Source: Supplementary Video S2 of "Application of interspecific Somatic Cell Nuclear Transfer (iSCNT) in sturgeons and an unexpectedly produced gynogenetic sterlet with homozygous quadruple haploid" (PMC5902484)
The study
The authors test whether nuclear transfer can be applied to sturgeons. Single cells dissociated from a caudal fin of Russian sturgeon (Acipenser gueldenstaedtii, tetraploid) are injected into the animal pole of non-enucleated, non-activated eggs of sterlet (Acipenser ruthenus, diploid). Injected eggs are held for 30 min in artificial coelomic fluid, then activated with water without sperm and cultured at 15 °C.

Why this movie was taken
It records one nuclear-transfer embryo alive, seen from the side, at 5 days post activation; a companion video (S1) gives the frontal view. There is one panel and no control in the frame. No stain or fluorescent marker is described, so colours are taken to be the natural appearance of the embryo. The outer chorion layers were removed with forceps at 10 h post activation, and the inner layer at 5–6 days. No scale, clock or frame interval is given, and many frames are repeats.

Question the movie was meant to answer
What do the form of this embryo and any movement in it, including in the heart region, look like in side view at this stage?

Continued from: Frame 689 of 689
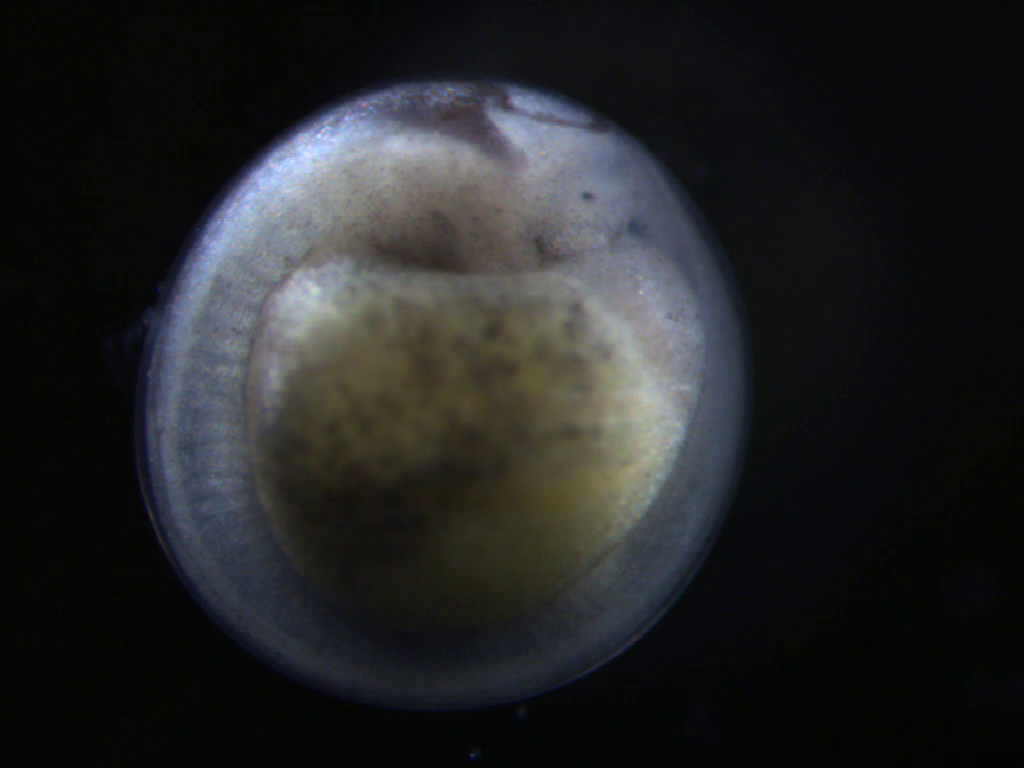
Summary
The embryo lies curled around a large yolk mass, with a head, segmented trunk and tail already built. In sturgeons the yolk cells are extraembryonic food that the growing gut encloses (PMC11169612). Beneath the head, against the front of the yolk, its heart region changes form repeatedly, very probably because self-excited cardiac muscle is contracting and refilling, shifting the heart wall, blood or pericardial fluid beneath thin skin.

Three states recur in order. The chamber wall turns pale and full (from about frames 29, 119, 209, 299, 389, 479, 567 and 657). A flush then lies low beside the yolk (59, 149, 241, 331, 419, 509, 597 and 689), and next spreads up beneath the head (91, 181, 269, 359, 449, 539 and 629, as at frame 1). Each pale phase also pushes the chamber and the nearby yolk edge by about 0.3% of the embryo's width, so there is real motion as well as a change of tint. The trunk does not twitch in any view, so it does not drive these changes. The holds between states are repeated frames: a new view appears only about every 30 frames, giving three per cycle. The three forms drift slowly together, so the beat is steady but slightly shorter than three views, about 88 frames. The focus sank below the skin at about frames 209–267 and returned, while the cycle continued.

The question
The movie answers this in large part. The form is clear from frame 1: a head with a small pigmented spot, probably the eye rudiment, somites, a tail wrapped round the yolk, and a bulging chamber in the pericardial position. Repeated local movement is also clear. Frames 119, 223 and 305 show pale phases, whereas frames 1 and 689 show more flush along the yolk. The cycle continuing through refocusing, and its slow drift, rule out looped footage.

A beating heart is the best explanation, and the authors' caption also describes a swollen, beating heart. In the frontal companion movie a blood-tinted chamber at the matching site flushes and pales about every 87 frames, although its views are spaced differently. If both movies have the same time scale and beat, this agreement means that the order seen here is real and not an effect of sparse sampling. The flush is therefore probably blood, but blood cells and the heart wall are not resolved here. Absolute heart rate, flow direction and circulation remain unknown. Without a control the movie cannot judge normality, and it cannot show whether the donor nucleus contributed.

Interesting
First, the trunk never twitches although somites are present. Its muscle or motor nerves may be immature or impaired, but confinement in the inner chorion layer, if still present, anaesthesia or a short recording between bouts would look the same, and only 24 separate views exist, so a quick twitch between them would be missed. Longer, faster recording, touch tests and muscle and motor axon staining, beside fertilised siblings, would help.

Second, a dark, sharp-edged cleft persists over the hindbrain. It may be the normal ventricle under a thin roof, or incomplete neural closure. I favour the ventricle with low confidence. Sections or a dye injection into the ventricle, with stage-matched controls, would decide.

Third, the heart chamber looks roomy, and the authors call the heart swollen. This could be an enlarged heart or pericardial oedema, which haploid zebrafish show (PMC7615942); sterlet larvae with haploid cells can also be malformed (PMC8745760). It does not visibly enlarge here, and the cause is only a guess. Chamber measurements over days, high-speed heart imaging, and ploidy and species-specific DNA tests on the same embryo would separate these.

